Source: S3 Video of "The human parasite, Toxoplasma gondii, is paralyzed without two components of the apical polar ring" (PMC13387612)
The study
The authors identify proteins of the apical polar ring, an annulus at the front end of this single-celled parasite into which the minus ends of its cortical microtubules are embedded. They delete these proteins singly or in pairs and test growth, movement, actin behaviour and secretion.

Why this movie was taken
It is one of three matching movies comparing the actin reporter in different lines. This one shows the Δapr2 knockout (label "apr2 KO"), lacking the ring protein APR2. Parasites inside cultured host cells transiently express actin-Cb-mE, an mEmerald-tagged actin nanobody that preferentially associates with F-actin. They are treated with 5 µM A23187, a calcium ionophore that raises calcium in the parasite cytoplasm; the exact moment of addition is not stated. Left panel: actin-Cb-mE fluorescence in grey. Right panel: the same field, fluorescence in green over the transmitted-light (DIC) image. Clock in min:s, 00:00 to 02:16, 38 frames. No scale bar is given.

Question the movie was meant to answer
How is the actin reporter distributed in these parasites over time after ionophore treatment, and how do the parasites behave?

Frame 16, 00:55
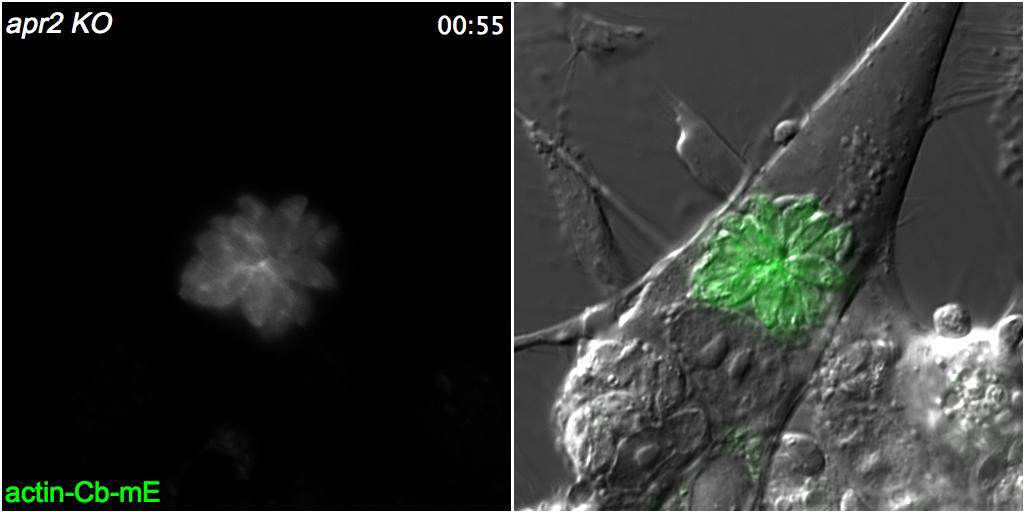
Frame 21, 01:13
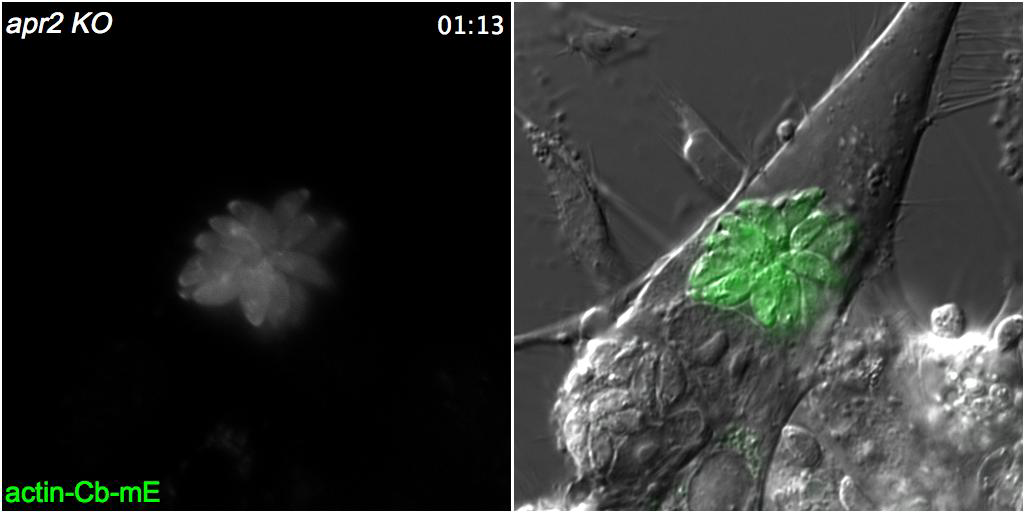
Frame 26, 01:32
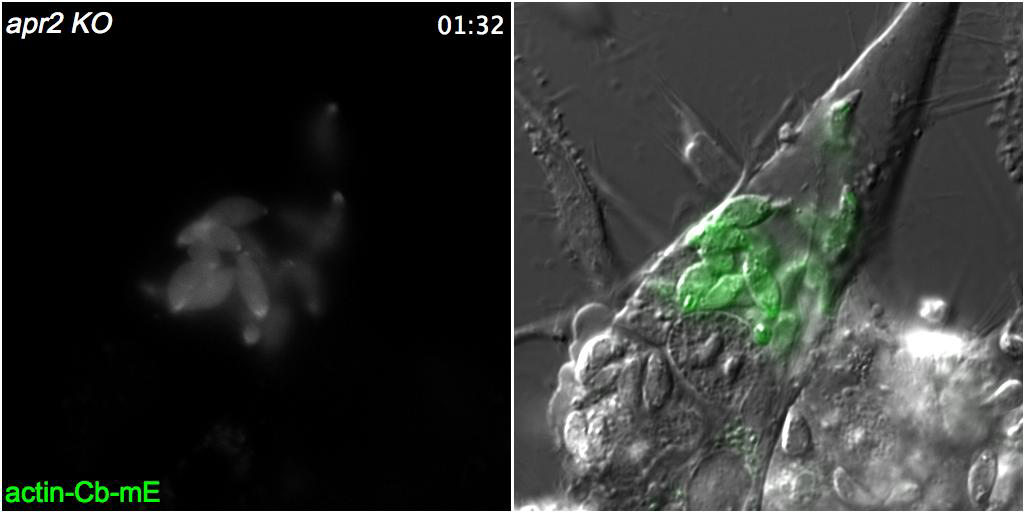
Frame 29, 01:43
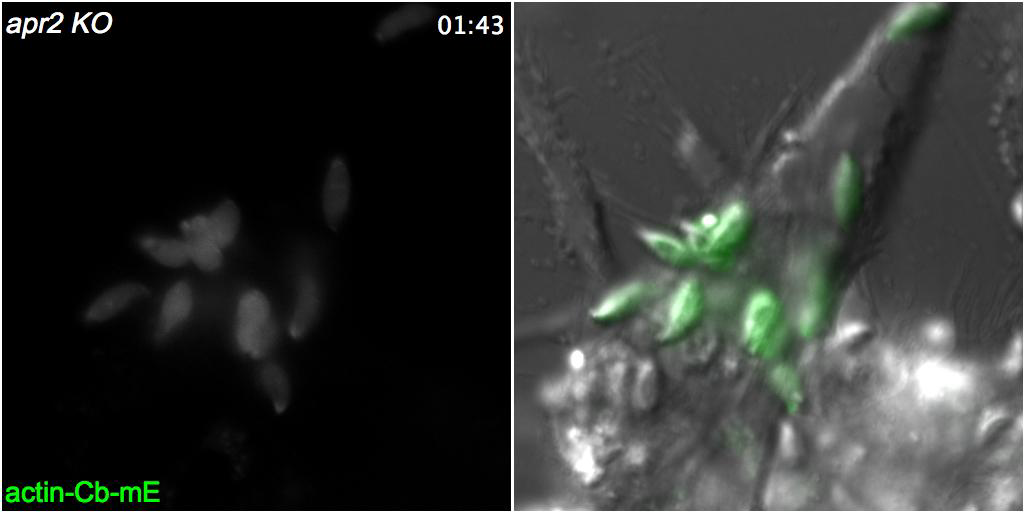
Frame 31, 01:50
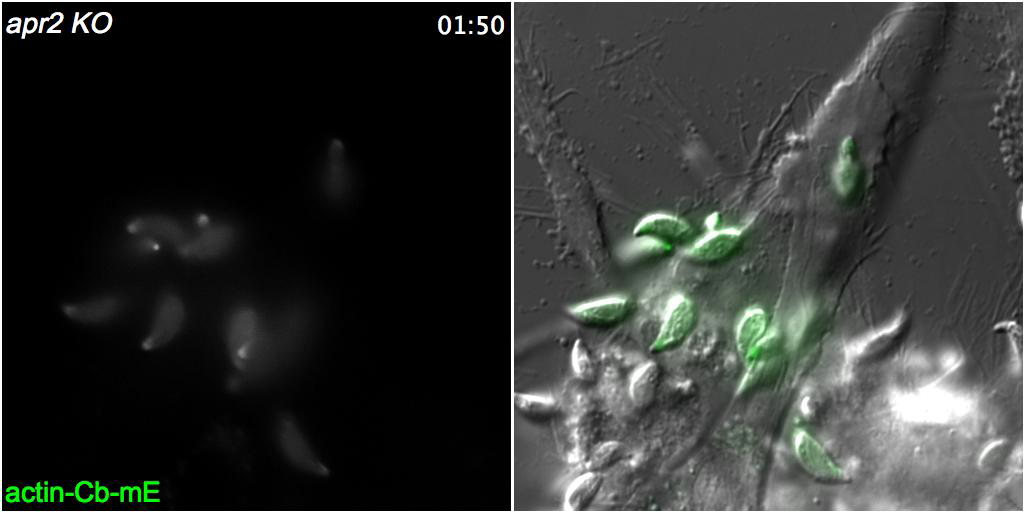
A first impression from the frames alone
Apical actin builds for about 20 s before the rosette breaks up, with no matching basal build-up. Seen: outer-tip actin-Cb-mE spots appear at about 01:06-01:10 and strengthen until 01:24, while no comparable spots form at the inner ends. The rosette scatters at 01:28. Established: normal calcium-stimulated parasites collect F-actin at the base around egress. Inference: without APR2, filament assembly at the tip continues but rearward hand-over is late or inefficient, so material piles up at or in front of the polar ring.

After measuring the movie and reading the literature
Actin builds at parasite front before escape
In one filmed group of parasites lacking the ring protein APR2, a fluorescent actin reporter brightens at about 8 of 12 visible front tips over roughly 20 seconds before they scatter, whereas in the one filmed normal group it brightens at the rear; the paper itself already reports this contrast.

What cannot be tested comes first. There is one filmed vacuole per line, one focal plane, no ring marker and no calcium sensor, so the cause of the pattern and its position relative to the ring stay inferred.

Toxoplasma moves by making actin filaments at its front and driving them rearward. In normal parasites a calcium stimulus gathers the reporter at the base, just before egress, in 127 of 127 parasites with A23187.

In the apr2 knockout vacuole the outer, apical ends light up instead. Unselected counting finds 0-3 outer spots at frames 13-19 and 7-8 at frames 20-24, while inner spots go from 3 to 0. Seven tips followed because they were bright doubled on average, from 17.8 to 35.5, between frames 19 and 24, about 20 s before scattering at frame 25. It is not universal: about 8 of 12 visible ends brightened, only 11 of 24 rim sectors rose 1.5-fold, and the sector median did not change. The unlit ends are mainly blurred ones on the right. The central actin network fades before most of the tip rise. Median signal is flat and no frame is repeated.

In the parental vacuole 0 of 24 rim sectors rise and central spots grow about fourfold. In the double-knockout vacuole tip spots form and persist.

The likely explanation is inefficient rearward transfer without APR2. The source's Fig 7D, where roughly 80% of apr2 knockout conoids stay retracted after A23187, fits this, because conoid movement is thought to gate actin entry to the cell cortex. The movie itself does not show transfer. Increased assembly or slower turnover remains possible.

'No basal build-up' holds to frame 24. Faint inner spots follow, and 1 of 1 leading escaper traced had a bright front at frame 26 and a bright rear at frame 28. The frame between is blurred, and other dispersed cells were not scored, so this is only a lead, at 20%.

The paper reports the main finding. Its text names the apical concentration, and Fig 6B marks it in this very vacuole at 01:23 and 01:49. It also credits earlier APR2 knockdown work, which I could not open. S6 Fig confirms that the line still glides, and Fig 8 that its adhesin secretion is not reduced. What is left is a time course from one vacuole and one uncertain cell, so I score it low.

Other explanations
1) A normal brief apical phase: about 10%. None in 1 of 1 parental vacuole at about 2.75 s per frame (0/24 sectors), but that is one vacuole with a denser rosette and higher background. 2) More apical nucleation or slower local turnover with normal transport: about 12%. Not separable here; the lack of inner spots before break-up argues against it. 3) Focus, hidden basal spots, or tips narrowing and protruding: about 6%. Flat median argues against; the unlit, blurred right-hand tips and single plane argue that focus does matter. 4) Reporter freed from the fading central network binding pre-existing tip actin: about 7% as full explanation, may contribute; the centre does fade first in the knockout, but the parental centre also fades (frames 9-13) and then gains basal spots.

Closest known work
Nearest opened: PMC13387612 (source; passages and figures opened): same line, drug, reporter, movie and conclusion; only a tip-versus-time count and the one-cell late rear spot are left. Ren et al. PNAS 2024: not found in the search and not opened; known only through the source (APR2 knockdown, BIPPO, apical reporter concentration) and PMC12671742. PMC12671742 (opened, passages): cites APR2 downregulation as severely disrupting apico-basal F-actin flux; it depletes RNG2 itself. PMC6372287 (opened, passages): parental basal build-up shortly before egress; without MyoA, F-actin stalls at the conoid-IMC junction; different gene. PMC9436145 (opened, passages): A23187 gives basal accumulation in 127 of 127 parental parasites, absent in about 58% of 125 akmt knockouts. PMC12663574 (opened by keyword): nothing relevant found on APR2.

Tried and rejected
Bleaching, overall brightening and duplicated frames (not supported). Parental apical phase (not seen). '7 of 7 tips' as a headline: dropped, because tips were chosen for being bright; replaced by unselected spot and sector counts. Whole-mask rim/core values after break-up were not used, as the mask no longer follows a rosette. Frame 29 leader measurement failed on clock pixels and was discarded. Apical/basal counts in dispersed cells were not made: cells overlap, tilt and go out of focus.

